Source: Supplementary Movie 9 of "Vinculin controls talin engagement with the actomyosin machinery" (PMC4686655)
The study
The authors express talin and vinculin constructs in cultured cells to test how these two actin-binding proteins contribute to focal adhesions, the sites linking integrins to the actin cytoskeleton.

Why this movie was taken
It is a fluorescence loss after photoactivation (FLAP) experiment. Talin1/talin2 knockout mouse kidney collecting duct cells express full-length talin tagged with photoactivatable GFP (grey), which becomes visible only after a 405-nm pulse in a chosen region; fading there reports loss of activated talin. Panels, left to right: talinFL without vinT12; with vinT12 (constitutively active vinculin); with vinT12 I997A (the same, with a mutation reducing actin binding and bundling). The coloured inset at the top right of each panel appears to be a fluorescence intensity plot, as in related movies; its colour scale is not given. The first frame is labelled "Pre-activated"; then images every 10 s for 5 min, clock in min:s. Spinning disk confocal. Scale bar 5 µm.

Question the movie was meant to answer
How does photoactivated talin fluorescence in focal adhesions change over time, and does this differ between the three conditions?

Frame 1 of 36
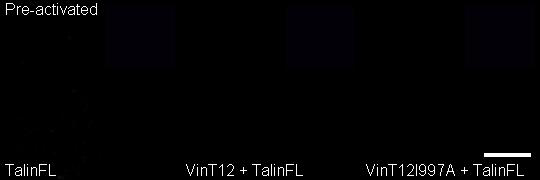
Talin is the core link of the focal adhesion: its head binds and activates integrin, while its rod binds actin and, when stretched, exposes binding sites for vinculin. These kidney cells lack both endogenous talins, so whatever adhesions they build should depend on the tagged full-length talin. Vinculin normally folds shut through head-tail contact. VinT12 has that contact weakened, leaving its head free to bind talin and its tail free to bind actin; I997A keeps the open form but impairs actin binding and bundling. Adhesion talin is normally in exchange with a cytosolic pool, and marking a subset of molecules in place will show how long they stay. If active vinculin holds talin there, the mark should fade more slowly, and the mutant asks whether that hold needs vinculin's grip on actin.

At this moment almost no talin has been made visible. All three cells are essentially dark, with only barely detectable specks in the talin-only cell, and the intensity insets are near-empty. That reflects unconverted photoactivatable GFP rather than missing talin or adhesions, which cannot be judged yet. The low baseline means signal appearing after the pulse can be attributed mainly to newly activated molecules.

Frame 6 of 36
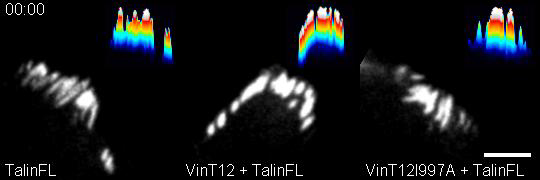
The 405-nm pulse has converted talin in all three cells, revealing that the tagged protein is already concentrated in focal adhesions along the cell edge. With no endogenous talin, this fits full-length talin rebuilding the integrin–actin link. Many adhesions in the talin-only and I997A cells are narrow streaks lying across the edge, probably aligned with actin pulling inward. In the vinT12 cell they are thicker and partly merged into a band following the margin, which may reflect active vinculin stabilising or enlarging adhesions, though one cell cannot separate that from cell shape.

Weak haze between and behind the adhesions is probably converted cytosolic talin, which should disperse quickly by diffusion; the adhesion-bound molecules are the ones to follow. This is the clock's zero, so nothing yet speaks to turnover. The insets peak near the top of their scale in every cell, and clipped bright cores could mask early loss.

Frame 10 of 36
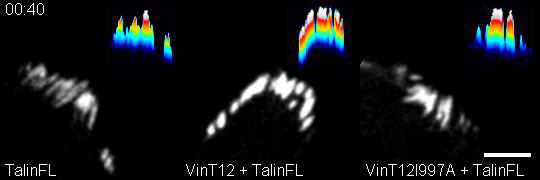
Activated talin is already leaving the adhesions of the talin-only cell. Its streaks lose about a quarter of their signal over 40 s, and most inset peaks drop away from the top of the scale, yet each streak remains recognisable and has hardly moved. That points to molecular exchange rather than disassembly: marked talin probably unbinds from integrin and actin and diffuses off, while dark, unconverted talin takes its place.

In the vinT12 cell most adhesions and the inset profile barely change, as expected if open vinculin holds talin in the complex, though clipping could hide modest loss in the brightest ones. One small adhesion set back from the band does dim by about a fifth, partly because the haze around it clears. The I997A cell loses signal fastest from its weak adhesions at the flank. Its central ones also fall by roughly a fifth as their clipped cores shrink, so impaired actin binding may already be weakening the hold. Haze around the adhesions thins, most clearly in front of and behind the vinT12 band, fitting dispersal of cytosolic talin. Bleaching may contribute, but the steady vinT12 arms argue against it as the main cause if imaging was matched.

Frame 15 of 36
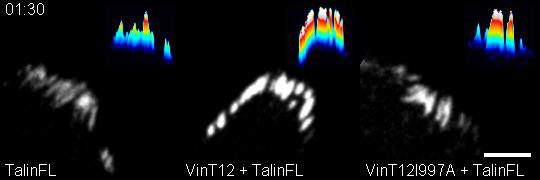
Talin keeps exchanging out of the talin-only cell's adhesions, gradually rather than in a burst. By 1:30 about 40% of the marked signal has gone, from the isolated adhesion farther along the edge as much as from the main group. The brightest adhesion still reaches near the top of the inset because it started highest and clipped, not because it holds talin better. Such even fractional loss suggests a common release rate. The main group also creeps inward by about 0.3 µm while the isolated adhesion hardly moves, so drift alone does not explain it. Actin pull sliding the adhesions, or faster talin loss from their outer ends, could.

Most vinT12 adhesions show little loss, about a tenth overall, so most of their marked talin probably stays bound for longer than this 90 s window. The small inner adhesion is the exception, having lost about a third. A faint streak just beyond one end of the band has brightened since the pulse, so it may be capturing released talin.

In the I997A cell, the central adhesions have lost over a quarter: their clipped cores shrink and separate streaks emerge. Talin is leaving there more slowly than in the talin-only cell as far as clipping allows. This tentatively suggests that open vinculin slows talin release partly through its head, with actin binding strengthening the hold.

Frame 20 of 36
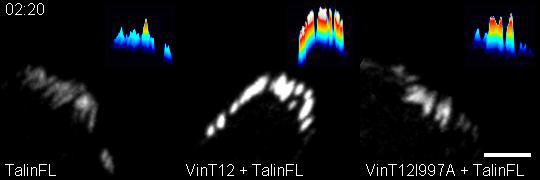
Talin is now measurably leaving even the strongest adhesions of the I997A cell. Over these 50 s their central inset peaks fall out of the clipped range and their cores dim to about 60% of the starting signal, so the loss there is no longer hidden. Open vinculin with weakened actin binding therefore does not hold talin as firmly as vinT12 does. Its adhesions still keep more signal than those of the talin-only cell, which fits partial retention through the vinculin head binding talin, but unknown starting levels and one cell per condition leave that provisional.

In the talin-only cell, the brightest adhesion and its dimmer neighbours each lose about a fifth of what they had left. The dim ones seem to change less only because less marked talin remains, so one exchanging pool explains the decay so far without a more tightly bound fraction. By about 2:00 half of the marked signal has gone.

The vinT12 adhesions keep nearly all the signal they had at 1:30, with most inset peaks still clipped. Their marked talin probably remains bound beyond 2 min, most likely because vinculin bridges it to actin. Adhesions in all three cells continue a slow inward creep, greatest in the talin-only main group.

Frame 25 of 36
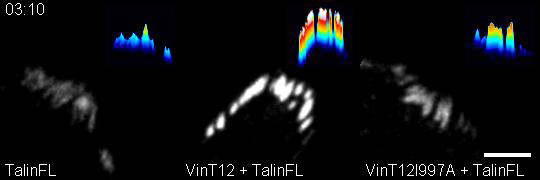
Talin goes on leaving the I997A adhesions slowly, with no clear plateau. Over these 50 s the peaks of the two central adhesion groups sink from near the top of the inset to a middle-upper level, with some frame-to-frame flicker, and about half of their starting signal remains. Open vinculin that grips actin poorly therefore seems to delay talin's release rather than lock it in place. Its head can probably still bind talin: in other cells, open or tailless vinculin binds talin tightly even when actin is disrupted (PMC7039207, PMC3580286). The loss here may thus reflect a weaker anchorage of the whole vinculin–talin complex to actin, rather than failure of the head–talin bond.

In the talin-only cell, bright and dim adhesions again lose about a fifth of their remaining talin, leaving a little over a third of the starting signal. The absolute steps are smaller, but the fractional rate has not clearly slowed.

The vinT12 adhesions hold most of their talin past 3 min. Their less clipped flank adhesions have lost less than a tenth, so clipping alone is unlikely to explain the stability. Adhesions in all three cells keep edging inward and lose signal at their outer ends, yet they remain identifiable, so the difference still looks like talin's residence time rather than adhesion disassembly.

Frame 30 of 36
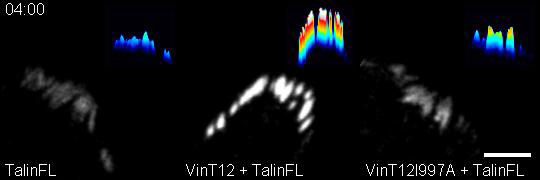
Talin loss continues in the two cells that were losing it, in ever smaller absolute steps because less marked talin is left. In the talin-only cell, the adhesion that had stayed brightest drops almost to the level of its neighbours. They too lose about a fifth of their remaining signal over these 50 s, leaving roughly 30% of the start. The brightest one's earlier excess was therefore mainly exchangeable talin rather than a permanently fixed pool. The signal that remains could still be exchanging, or include marked molecules that have rebound.

In the I997A cell, the central adhesions fall from about a half to somewhat over 40% of their starting signal, with frame-to-frame flicker on top. Talin is still escaping slowly, and these adhesions remain brighter than the talin-only ones, in line with partial retention.

The vinT12 adhesions stay bright while creeping slightly inward. Their clipped peaks narrow, and total signal is down by roughly a quarter since the pulse, so slow exchange or bleaching is under way, but most marked talin has stayed bound for 4 min. The loss is greater in the small inner adhesion, near half, and in the small ones at the cell's apex than in the arms of the band. That contrast with I997A still favours vinculin's grip on actin as a main part of the hold.

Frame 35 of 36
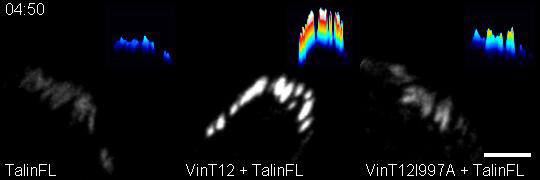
Talin keeps exchanging out of the talin-only adhesions, although the changes are now small in absolute terms. Over these 50 s they lose about another sixth of their remaining signal, with no true plateau, and bright and dim adhesions converge at a similar low level. Dim streaks still mark the adhesion sites, so a minority of activated talin, about a quarter, remains, either yet to be released or repeatedly rebinding. A true immobile fraction would need longer imaging to establish.

In the I997A cell, the central adhesions sag only slightly, within fluctuations that include a brief partial rebound, so continued release is likely but barely resolvable here. They still hold more marked talin than the talin-only adhesions.

The vinT12 adhesions slip only a little further and keep nearly three-quarters of their starting signal, or over four-fifths in the arms of the band, so most of their talin has probably stayed bound for nearly 5 min. Clipping may hide some loss. The final ranking fits open vinculin slowing talin's departure, with its actin link providing much of the hold. One cell per condition and differing expression levels limit how firmly that can be concluded.

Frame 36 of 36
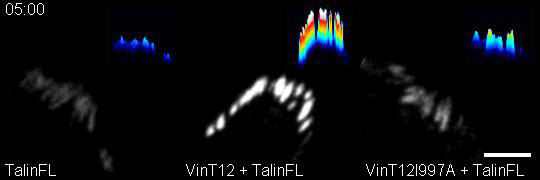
Talin's distribution changes little over these last 10 s. The talin-only adhesions dip slightly, as expected if their slow decay goes on, and the vinT12 ones stay bright. In the I997A cell, the central inset peaks dip a little and the streaks look fainter. A single step like this is close to earlier flicker, so it fits slow continued release of talin but does not demonstrate it.

At 5 min the same adhesions can still be recognised in all three cells, but they have not stayed where they were first marked. Their signal lies farther from the edge, by roughly 0.5–0.8 µm in the talin-only main group, 0.4–0.5 µm in the I997A central group and 0.2–0.4 µm with vinT12. The isolated talin-only adhesion has hardly moved. Actin pull probably slides many of them inward, and loss of talin from their outer ends may add to the shift, as may some drift. The structures have nonetheless outlasted most of the activated talin in the talin-only cell and over half in the I997A cell, so an adhesion can persist while its talin is exchanged. Open vinculin probably slows that exchange most when it can also bind actin, although I997A impairs bundling too, so this movie cannot separate simple actin attachment from filament cross-linking.

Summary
Talin links integrins to actin within focal adhesions, and its rod also binds vinculin. In these cells without endogenous talin, tagged full-length talin concentrated in adhesions along the cell edge, as the 405-nm pulse revealed at 0:00. The adhesions then persisted for 5 min, most creeping inward by a few tenths of a micrometre, while marked talin left at rates that differed between cells. In the talin-only cell, signal fell by about a quarter by 0:40 and half by about 2:00, and kept falling to a dim remainder of somewhat over a fifth at 5:00. This probably reflects unbinding and replacement by unconverted, invisible talin. With vinT12, adhesions stayed bright, keeping roughly three-quarters of their signal, suggesting that open vinculin holds talin in the complex. With vinT12 I997A, central adhesions took about 3 min to halve and kept somewhat under 40% at 5:00. Open vinculin's head probably delays talin release, while its tail's grip on actin, by attachment or bundling, strengthens the hold.

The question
Yes, talin loss differs between the conditions: it is greatest with talin alone, intermediate with vinT12 I997A and small with vinT12. Frames 10, 20 and 30 show the divergence and frame 36 the outcome; frame 1 shows the low signal before activation. The movie answers clearly for these three cells, but only partly for the conditions in general, because each is represented by one cell. Another Movie of the same study, also in talin-knockout cells, shows a similar slow loss with vinT12. Clipped peaks hide early loss, especially with vinT12, so its true loss may be larger than it looks, although its less clipped flank adhesions lose only about a fifth. Rates and immobile fractions need unclipped, bleach-corrected measurements from many cells. The mechanism is inferred, not shown.

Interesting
First, marked adhesions shift inward, most in the talin-only main group (roughly 0.5–0.8 µm in 5 min) and less with vinT12 (0.2–0.4 µm), while an isolated talin-only adhesion hardly moves. Actin pull may slide adhesions, and talin may leave faster from their outer ends; open vinculin bound to actin might resist both. The shift is clear, but its cause is uncertain, and some drift is possible. A second adhesion marker with fixed beads for reference would separate these.

Second, loss is uneven within single cells when open vinculin is present. In the vinT12 cell a small inner adhesion loses about half its signal while the arms of the band lose under a fifth. In the I997A cell one outer adhesion loses only about a third to two-fifths while its brighter central neighbours lose over 60%. Talin-only adhesions, by contrast, fade by nearly the same fraction. Local vinculin or actin supply may set talin's residence time. Confidence is moderate, as haze and clipping differ between sites. Imaging vinculin and traction alongside would help.

Third, a faint streak beside one end of the vinT12 band is already visible at 0:00 and roughly doubles in brightness by 5:00, and a fainter one farther along appears from about 1:00 onward. They could be weakly marked or growing adhesions capturing released talin. The brightening is clear for the nearer streak, but its cause is uncertain because both are dim. A second adhesion marker and activation of only part of the band would test recapture.

